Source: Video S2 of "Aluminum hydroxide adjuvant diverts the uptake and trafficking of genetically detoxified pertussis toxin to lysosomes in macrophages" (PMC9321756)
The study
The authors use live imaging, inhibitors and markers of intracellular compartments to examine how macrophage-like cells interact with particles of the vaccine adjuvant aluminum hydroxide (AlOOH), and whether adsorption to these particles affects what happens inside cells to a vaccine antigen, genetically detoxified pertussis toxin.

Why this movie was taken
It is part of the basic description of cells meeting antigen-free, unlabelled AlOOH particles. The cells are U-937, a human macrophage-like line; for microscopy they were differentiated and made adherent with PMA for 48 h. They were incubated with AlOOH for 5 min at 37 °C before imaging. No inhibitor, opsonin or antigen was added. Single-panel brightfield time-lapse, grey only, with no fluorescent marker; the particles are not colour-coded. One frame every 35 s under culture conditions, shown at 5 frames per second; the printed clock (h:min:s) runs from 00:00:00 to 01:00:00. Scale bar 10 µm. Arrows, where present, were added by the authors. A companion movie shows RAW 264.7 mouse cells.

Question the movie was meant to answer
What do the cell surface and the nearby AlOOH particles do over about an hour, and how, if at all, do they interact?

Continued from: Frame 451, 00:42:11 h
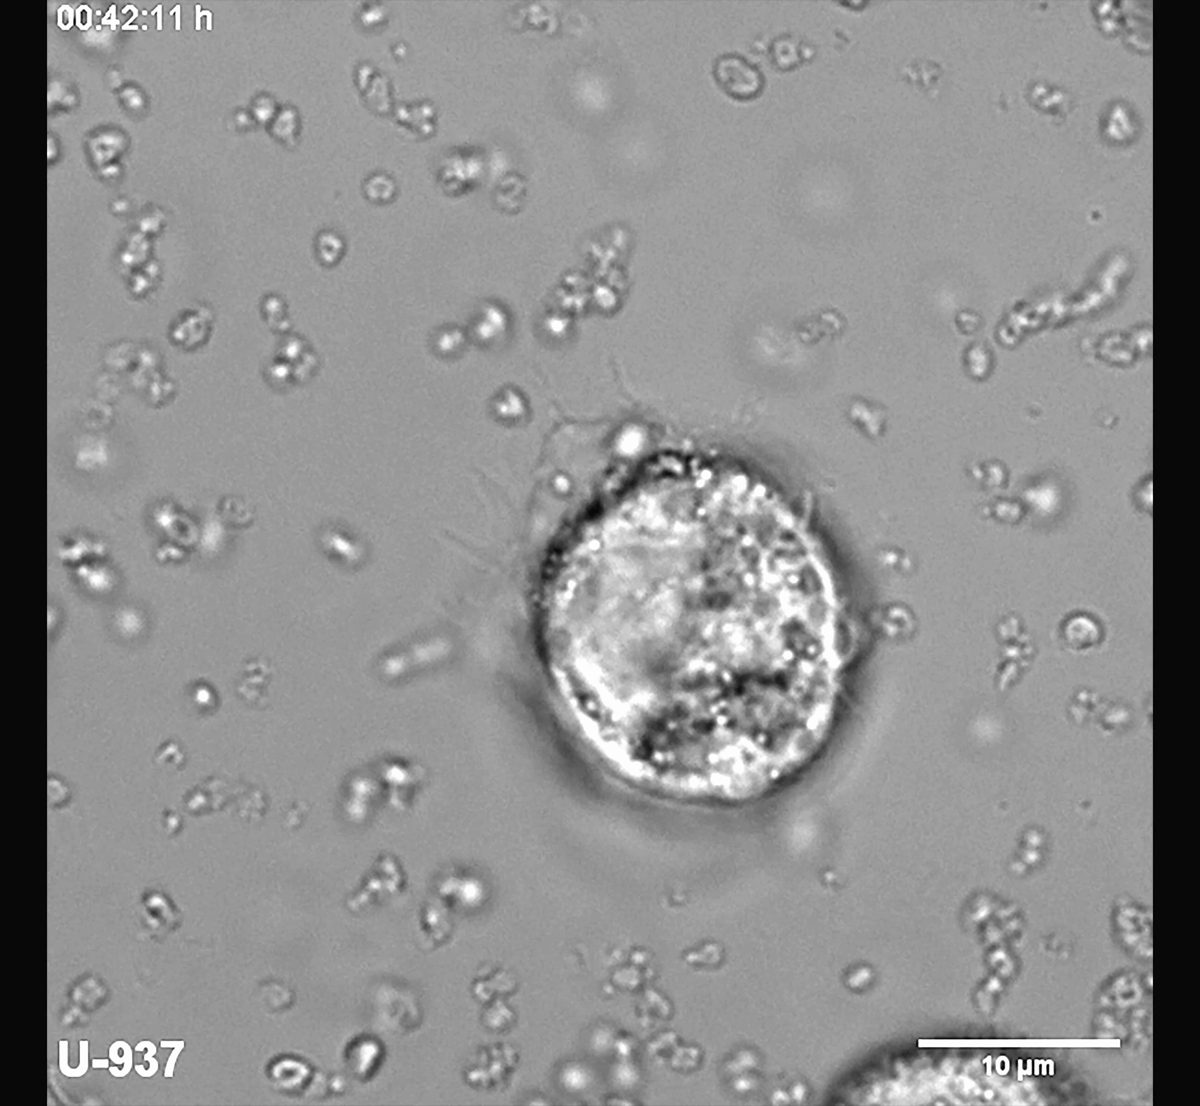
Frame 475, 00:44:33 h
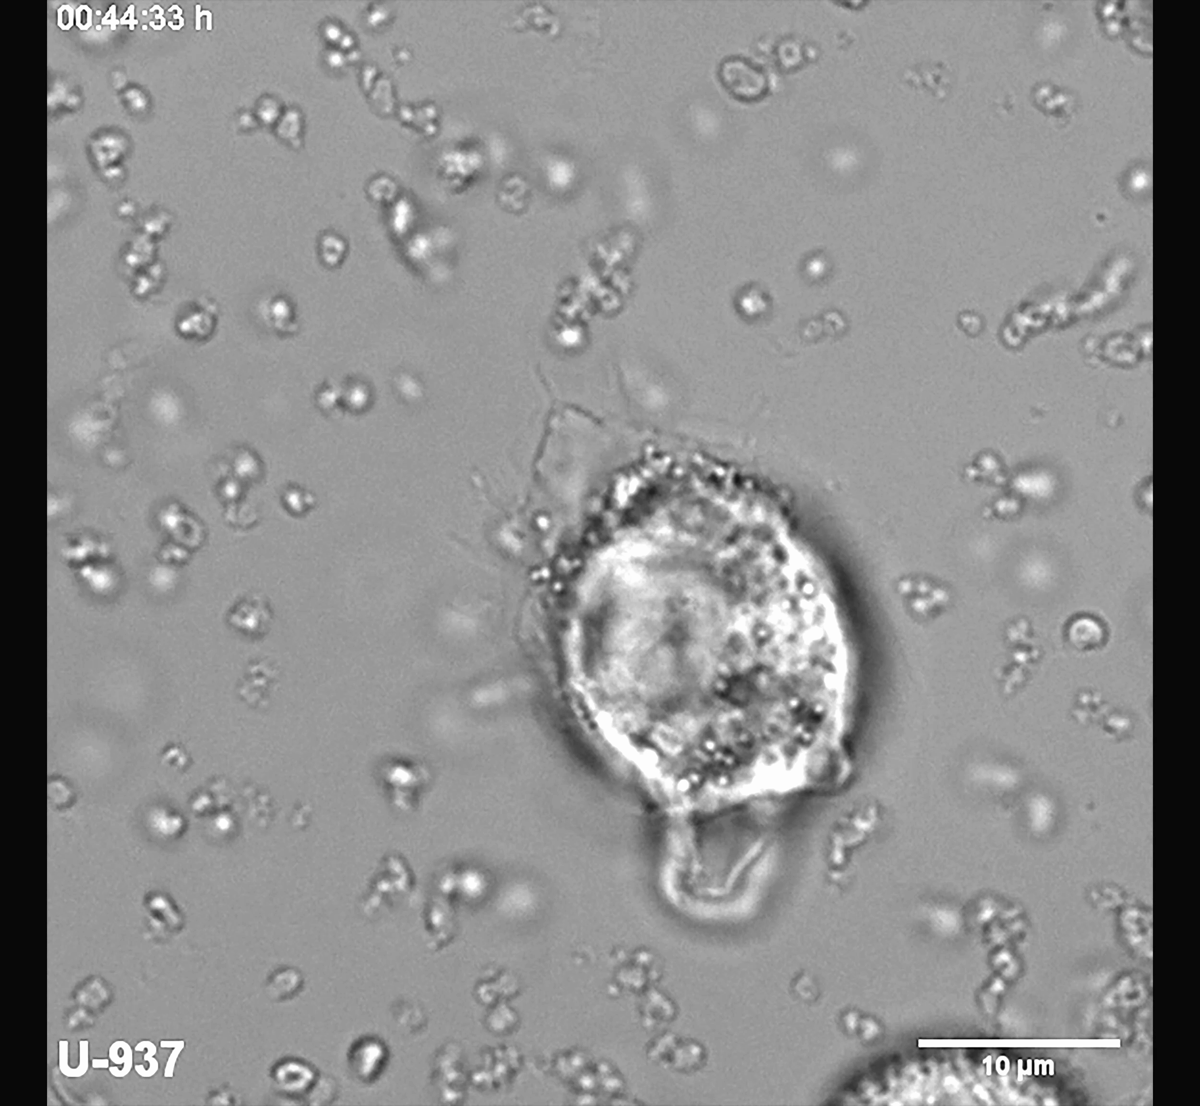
The macrophage throws out its largest looped fold so far, probably a macropinocytic cup in the making. At 43:22 only low folds lie along the lower margin; by 43:58 a loop stands about 7 µm out, and by 44:33 it has narrowed and shortened to about 5–6 µm, with a second edge folded inside. The squared outline and inner fold favour an actin-driven sheet over a pressure bleb. Its shrinkage could be the start of closure or collapse; it is not sealed, and no particle is recognisable inside.

A wavy strand beside it becomes a pointed fold reaching toward a newly settled cluster, probably AlOOH, then draws back to a small knob. The cluster stays outside, so probing again brings no capture.

As the opposite upper margin draws in, granules stand clear of it in clumps, strengthening surface attachment over uptake for these. A blurred rod outside that flank could be another particle, but it keeps release of the captured rod possible.

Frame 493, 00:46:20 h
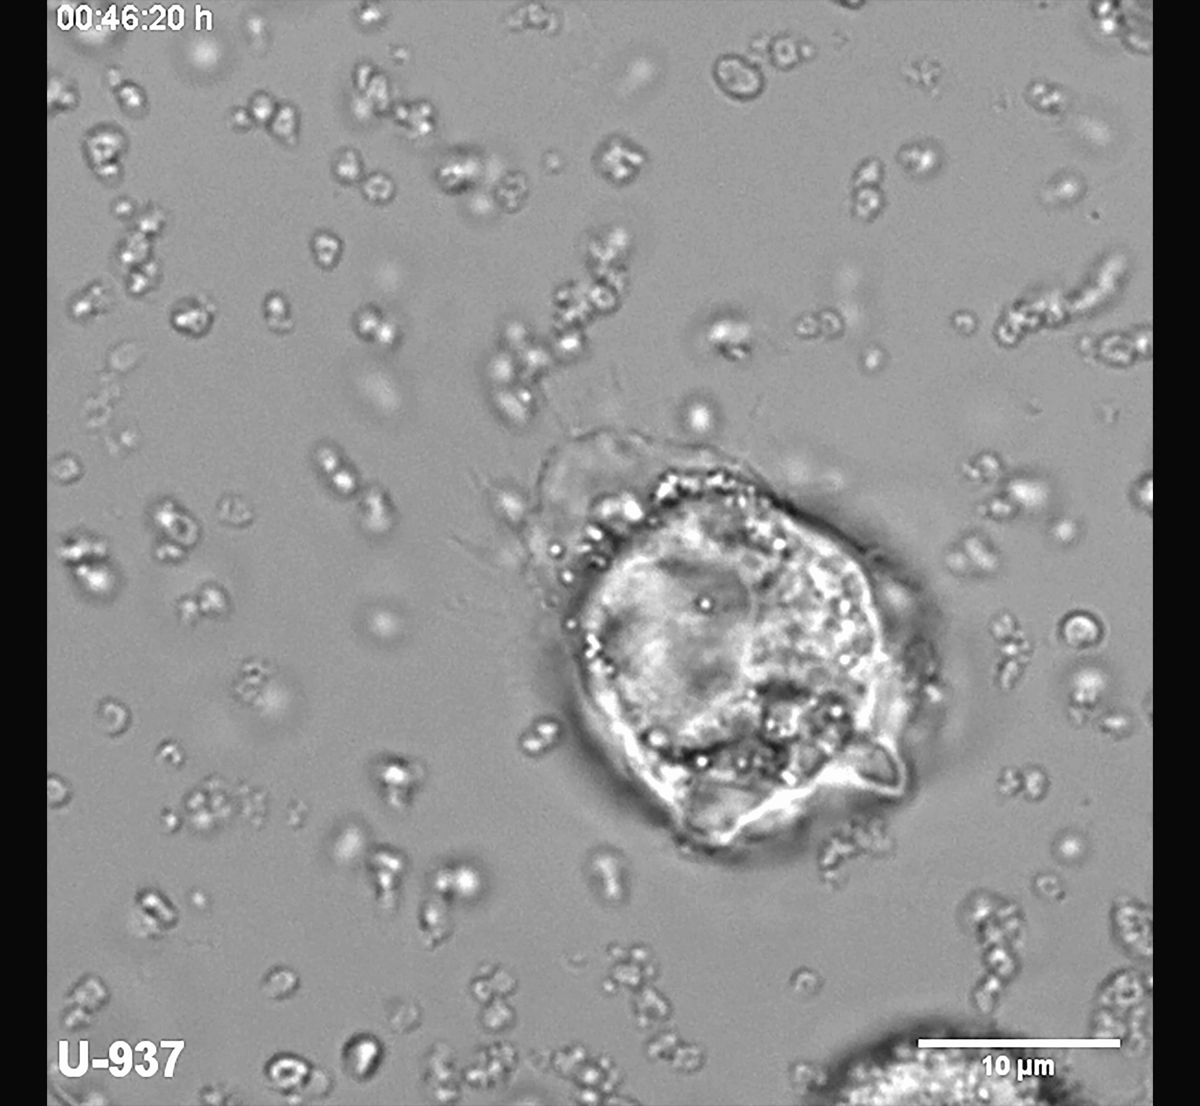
The macrophage draws its largest loop inward and probably seals it as a macropinosome, the clearest fold-to-compartment sequence so far. At 45:09 the loop has shortened and encloses an oval pocket at its base; by 45:45 the pocket, about 4 µm wide, lies against the body, and at 46:20 a clear compartment of similar size sits inside a pointed margin. This progression favours closure over collapse, probably by actomyosin contraction at the rim, but a connection to the outside could persist out of focus. I recognise no particle inside.

Ruffling meanwhile moves to the flank away from the probable nucleus: thin spikes at 45:09 give way to a veil about 5 µm out at 45:45, which has largely withdrawn by 46:20. A new triangular pocket, about 3 µm across, rises at its lower end. The body shifts about 1.5 µm that way, yet the neighbouring cluster remains outside.

The blurred rod seen at 44:33 is gone by 45:09, fitting a drifting particle, though release is not excluded.

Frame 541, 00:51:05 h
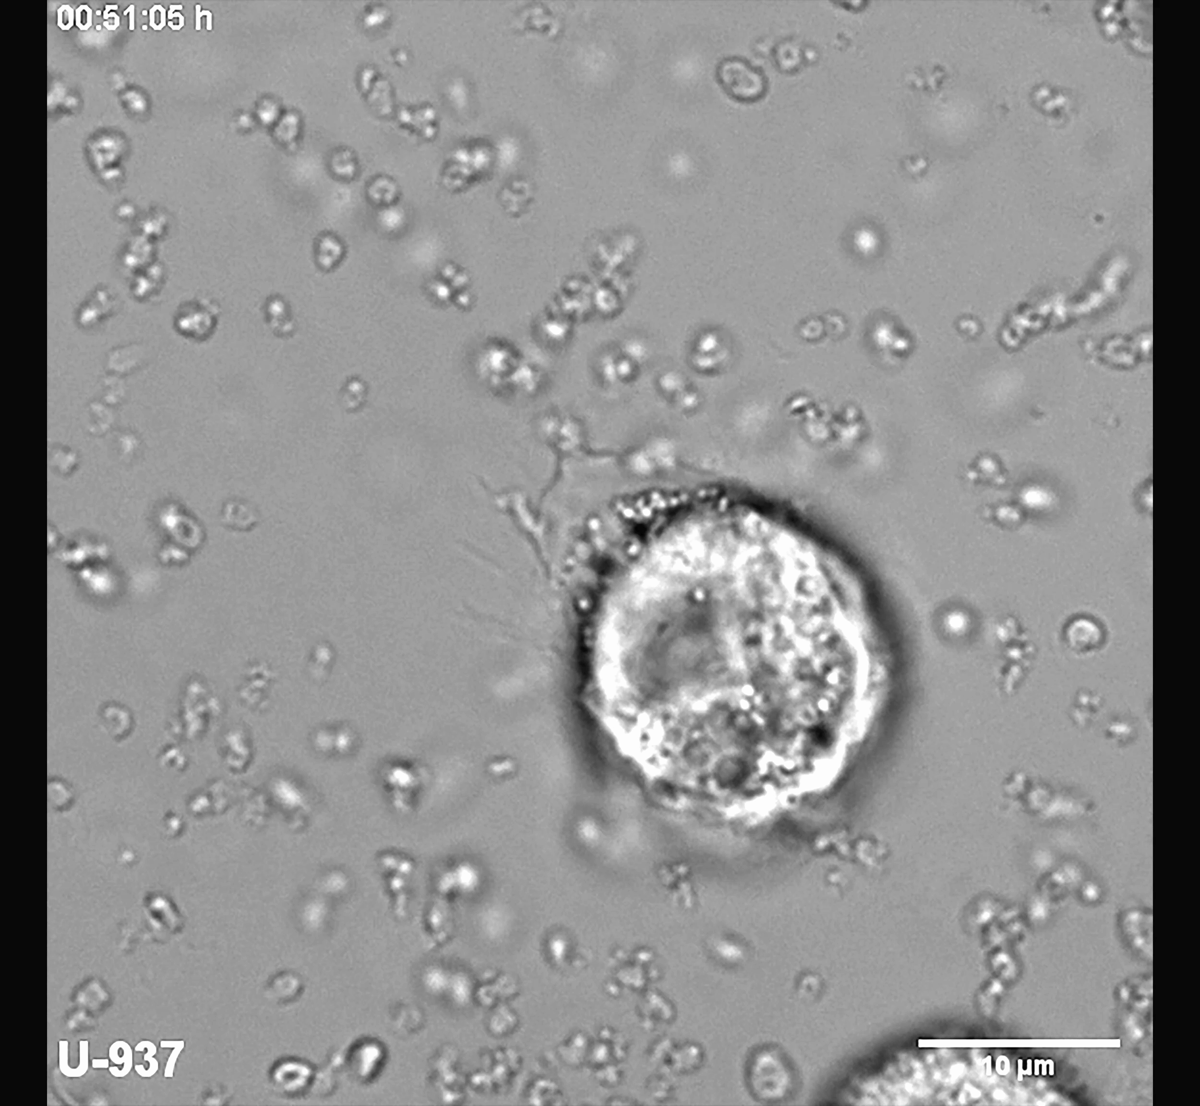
The macrophage carries its newest fluid compartment inward, then rounds up, which strengthens the case for macropinocytosis. By 46:56 the pocket formed from the large loop lies wholly inside the lower cytoplasm, a little over 3 µm wide. It flattens at 47:32, is about 2.7 µm across at 48:07 and about 2 µm at 48:43, and a vacuole of that kind persists to 51:05. It has probably lost fluid and membrane: in other macrophages, sodium and chloride efflux shrinks macropinosomes and eases membrane budding (PMC9203271). A different vesicle is possible. The triangular pocket folds into the flank, where a clear compartment 2-3 µm across lies just inside the margin at 47:32 and 48:07 before it fades, so this fold may have sealed too.

Ruffling continues as the body contracts by 1–2 µm. A blurred lower veil spreads around two clusters at 48:43; by 49:54 it has withdrawn, leaving one in place and drawing in neither visibly. A veil about 4 µm out on the flank away from the nucleus collapses by 51:05. The upper sheet thins to branched strands, possibly retraction fibres, one ending at a particle that shows no pull. The upper granules remain packed outside the retracting margin, supporting adhesion without visible uptake.

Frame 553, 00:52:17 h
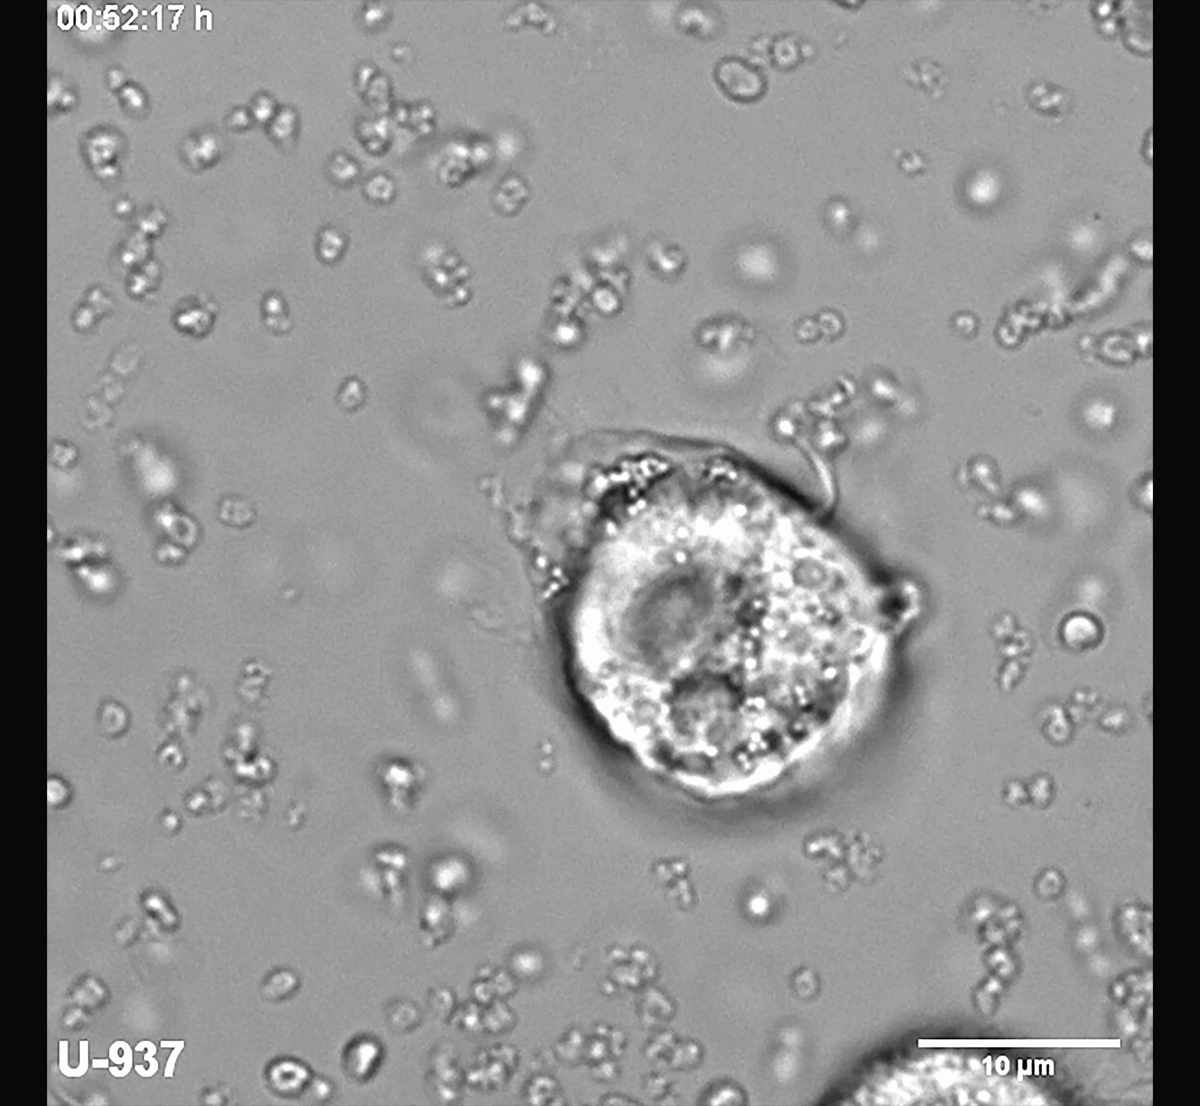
The macrophage quickly switches back from contraction to protrusion and reaches a new particle cluster. By 52:17 a thin, curved strand about 4 µm long joins the upper flank to the near end of a settled cluster, probably AlOOH. It resembles the probe that preceded the rod's capture, but the cluster has not moved closer, so this is contact only. Farther down the flank, a curled fold standing about 3 µm out at 51:41 shrinks within 35 s to a knob with a dark centre, which could be a closing cup or a collapsing ruffle.

Over the upper granules, a continuous veil replaces the branched strands, so those were more likely edges of a thin sheet than retraction fibres, as I suggested at 51:05. The granules now lie in clumps between the veil's edge and the body, still without visible entry.

A rounded compartment about 4 µm wide appears in the lower cytoplasm, where small vacuoles lay before. Fusion could have made it, but a focus change is possible.

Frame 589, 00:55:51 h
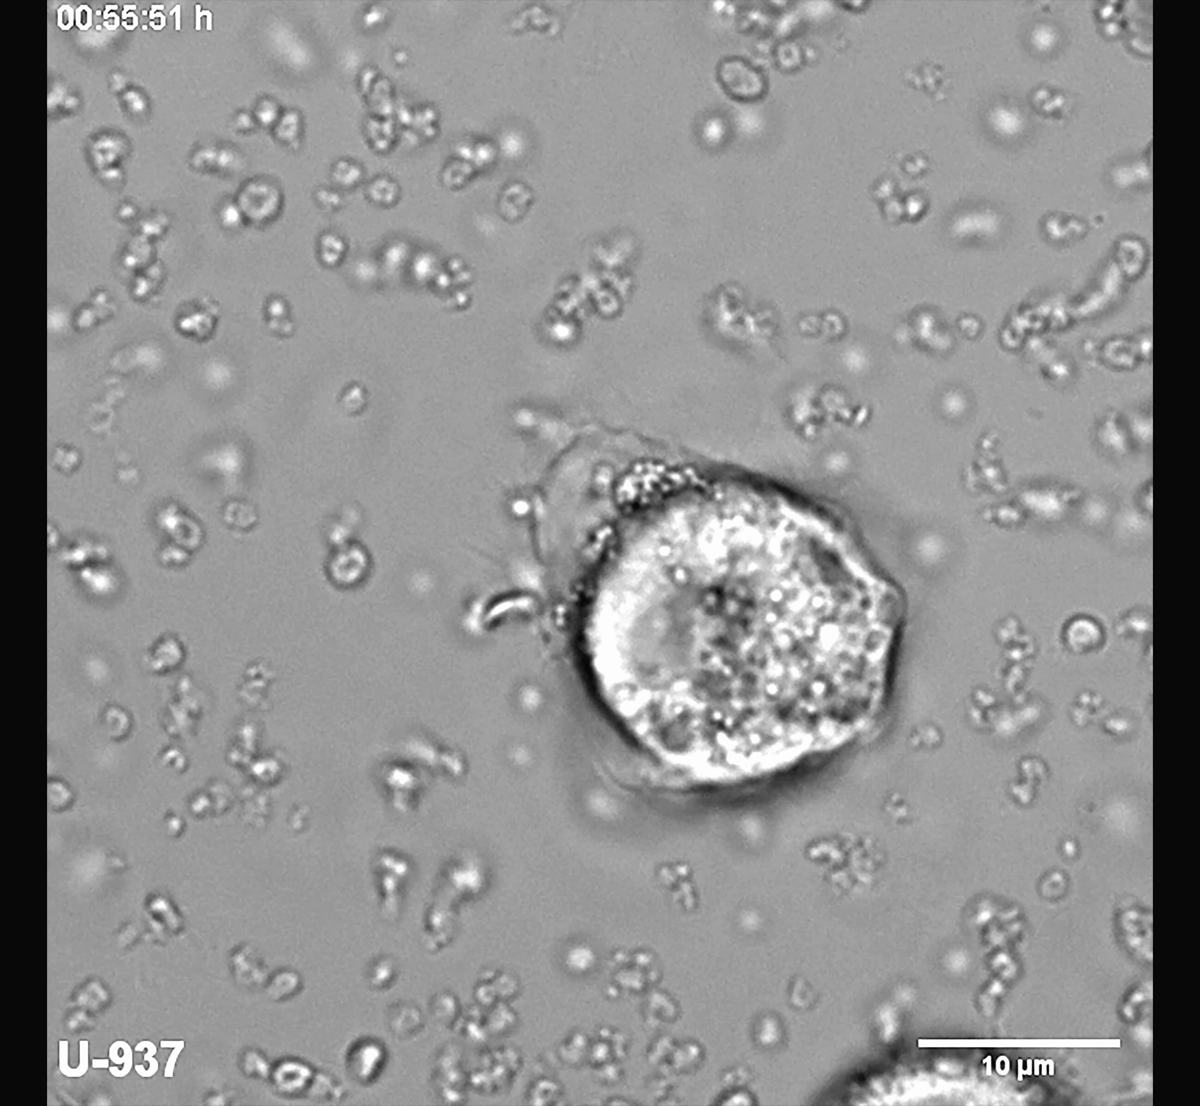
The macrophage withdraws its latest probe without gaining the cluster. The thin strand broadens into a pointed fold by 52:52, while the cluster swings so that its near end touches the fold; by 53:28 the fold is a lens-shaped pocket against the margin and the cluster lies free outside. The pocket then flattens into the edge. It may have trapped fluid or even a small particle, but neither can be followed inside. The dark-centred knob on the flank opens into a loop by 53:28, so it had not yet sealed. It and new folds below it sink into the margin by 55:51, probably as actin disassembles and the cortex contracts.

On the nuclear side, a sharp, rod-like body about 3 µm long, absent there at 52:52, lies just beyond the upper veil at 53:28. It turns and looks bent as it lingers near the veil's edge to 55:51, with no strand seen to pull it in. It is probably a particle that drifted in; a rod released by the cell is less likely but not excluded. Upper granules bunch into a raised clump beneath a re-expanded veil, still without visible entry.

The lower 4 µm compartment loses its outline by 54:04, leaving small vacuoles. Shrinkage is possible, but the nuclear outline fades too, which suggests a focus change.

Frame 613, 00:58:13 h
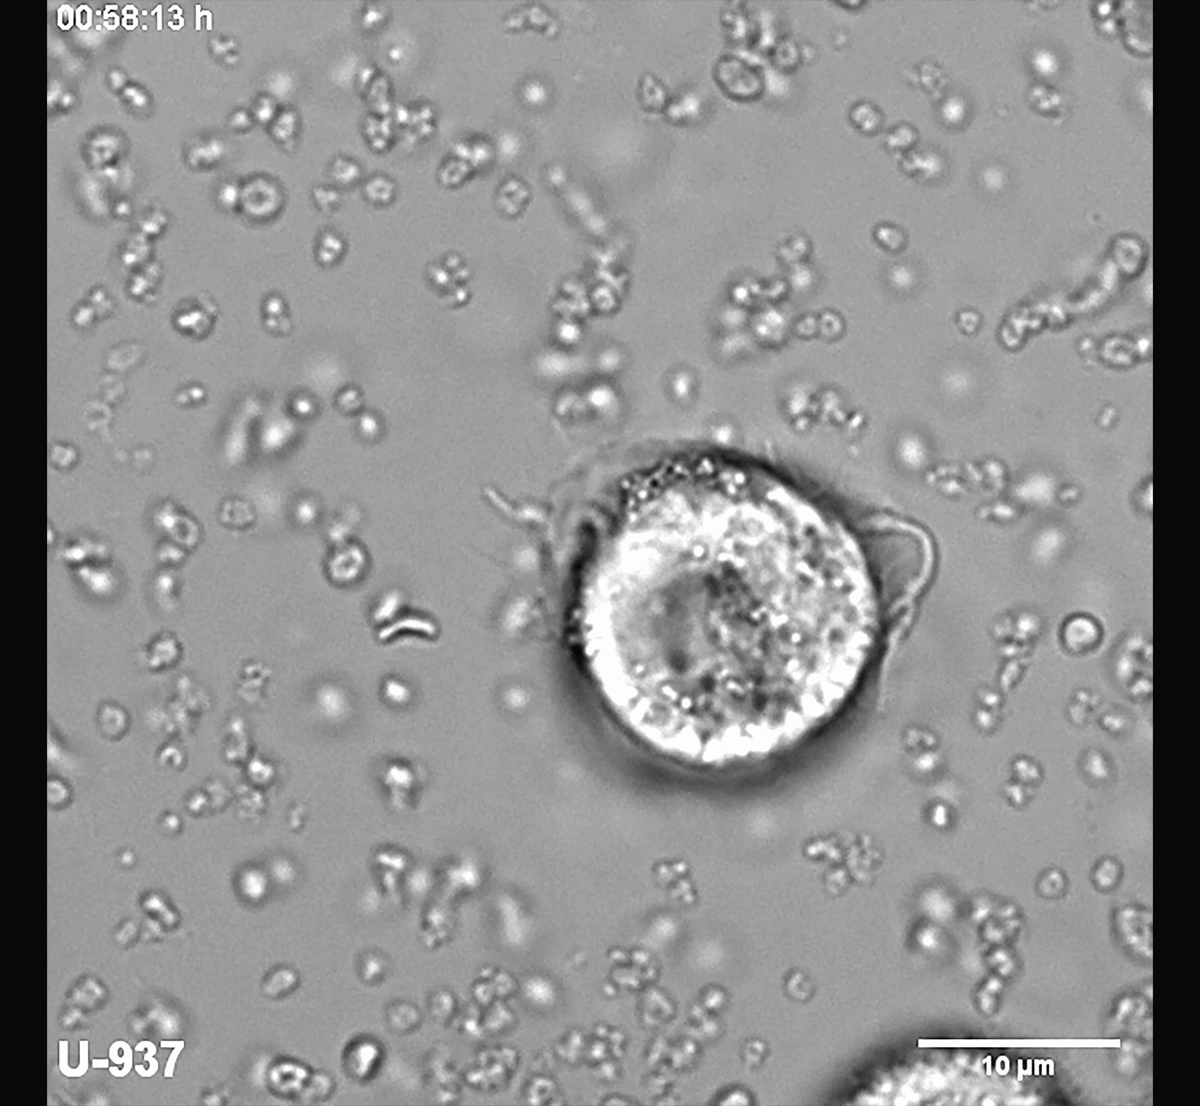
The macrophage contracts into a near sphere, then reopens ruffling on its smoothed flank. The angular margin away from the nucleus rounds up by 57:02 and the body narrows by about 1 µm, fitting renewed cortical actomyosin tension. From that edge a small curved strand appears at 57:38; within 35 s it is a broad loop standing about 3 µm out. So fast a rise suggests a local Rac-Arp2/3 burst; the loop is open and holds no recognisable particle.

On the nuclear side, the rod-like body leaves the veil: it lies about 5 µm farther out by 56:26, then turns in place as a bent rod without visible tether. Its minutes beside the cell thus ended without capture. It could be a released rod, but one that merely passed by is more likely.

The upper veil breaks into strands and shrinks while its granule clump flattens along the rim. Granules now overlap the cell edge, which could mean herding over the surface or a focus change; entry remains unresolved.

